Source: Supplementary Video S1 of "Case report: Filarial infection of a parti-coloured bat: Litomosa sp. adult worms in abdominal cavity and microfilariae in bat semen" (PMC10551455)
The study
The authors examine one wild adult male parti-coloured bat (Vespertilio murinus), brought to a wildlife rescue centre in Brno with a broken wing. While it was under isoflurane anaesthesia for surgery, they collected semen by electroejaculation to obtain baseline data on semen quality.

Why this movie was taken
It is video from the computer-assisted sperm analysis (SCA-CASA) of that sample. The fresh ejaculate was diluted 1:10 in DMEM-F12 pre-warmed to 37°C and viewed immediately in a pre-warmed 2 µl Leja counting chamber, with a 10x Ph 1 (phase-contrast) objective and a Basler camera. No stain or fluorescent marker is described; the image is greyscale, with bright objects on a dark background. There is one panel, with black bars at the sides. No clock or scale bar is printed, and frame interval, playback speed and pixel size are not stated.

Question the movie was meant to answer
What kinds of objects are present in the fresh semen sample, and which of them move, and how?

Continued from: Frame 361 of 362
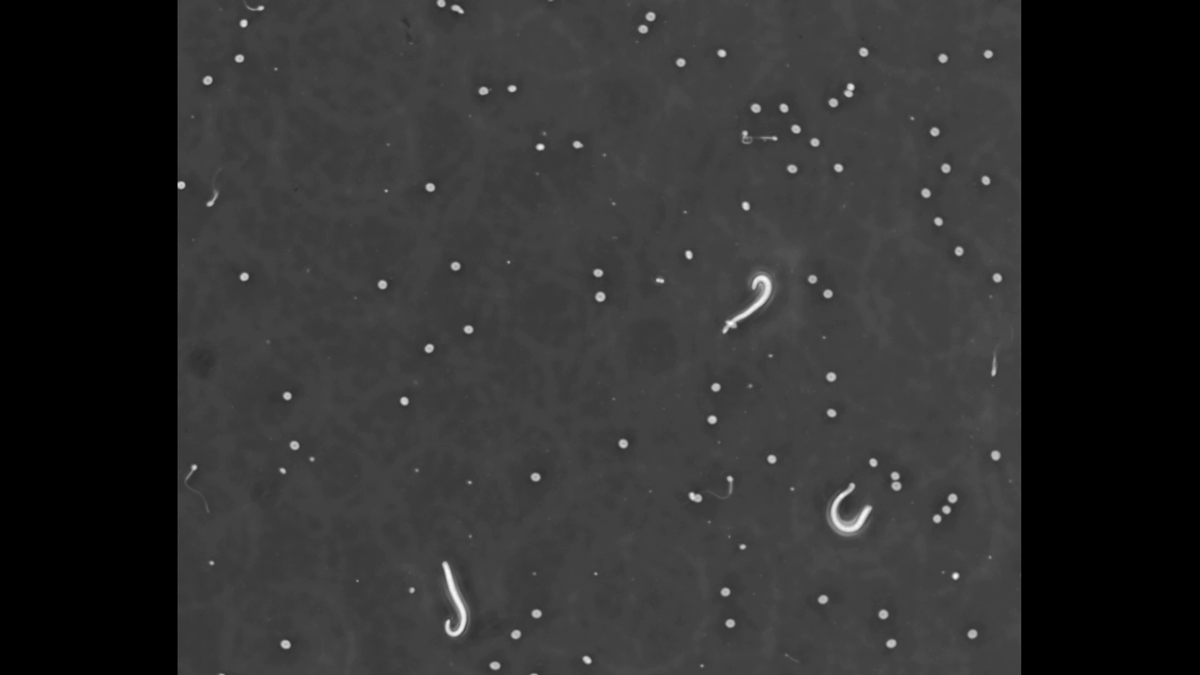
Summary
This diluted ejaculate holds two kinds of active swimmer among passive cells, and their mechanisms differ throughout the movie. Progressive sperm travel head first, driven by a beating flagellum. Fewer individuals are involved than the entries and exits suggest. One sperm followed without a break from frame 50 to 361 makes about one and three-quarter turns of a circle over three worm lengths across. Another, probably one cell that twice slips out at the right edge and returns, makes nearly four turns of a circle about two worm lengths across, in the opposite sense. Others cross on nearly straight or gently curved paths. A few sperm keep the same place and tail shape from frame 1 to 361 and are probably immotile.

The three worms bend constantly, as nematodes do by contracting dorsal and ventral muscle alternately, with one cycle every five to seven frames or so. Little of this becomes travel, under a tenth of a body length per cycle, probably because large bends slip in thin medium. Net travel is blunt end first in almost every interval. The upper worm ends about two and a half body lengths from its start. The lower-right worm goes out, has turned back by frame 254 and then turns again. The lower-left worm moves about 0.8 body lengths by frame 130, pauses, creeps another two-thirds between frames 188 and 254, then turns back.

Round cells, probably erythrocytes, mostly hold position and shift near swimmers or worms, so bulk flow is weak. Time is given only in frames because the interval is unknown; about a third of the displayed frames are repeats.

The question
The movie answers the movement part clearly and the identity part only partly. Three classes are visible in frame 1: sperm, numerous tailless round cells and three worm-like organisms. Some sperm swim progressively (throughout, with four at once at 130), while others never move. The worms coil, straighten and reverse curvature from the start, advancing several times more slowly than the sperm. Round cells show no self-propulsion.

Shape and thrashing strongly favour live larval nematodes, plausibly microfilariae, but cannot identify the species. Round cells that turn into narrow bars when a worm passes (near frames 205, 266 and 320), one of them two-lobed, show that at least these cells are discs. That favours erythrocytes without proving it. This one field cannot give reliable percentages of motile sperm.

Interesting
1. Worms and probable erythrocytes share the ejaculate. Blood carrying microfilariae may have leaked in during electroejaculation or injury, or larvae may already lie in the reproductive tract. In a survey of this species, filarial DNA was found in the testes of about two-thirds of males and in most bats overall, in all tissue types tested (PMC11920757). That makes both routes plausible, since DNA in testis could come from its blood or its tissue, so I leave this open. Paired blood smears, stained semen, worm PCR and tissue histology would distinguish them.

2. Two sperm loop in opposite senses. A focus shift between about frames 235 and 250 sharpens one and softens the other, so they swim at different depths. I favour one shared beat asymmetry seen from opposite walls (moderate confidence). If so, sperm at the top and bottom should turn oppositely; if asymmetry varies between cells, senses should mix at each wall. High-speed, depth-resolved tracking of many sperm would test this.

3. Worms thrash strongly but travel poorly, and sperm swim on after passing close to them. The worms may be suited to crowded blood or tissue, with little short-term effect on sperm (moderate confidence for the first, low for the second). Worm tracking in media of graded viscosity or cell density, and sperm motility over hours with and without worms, would test both.

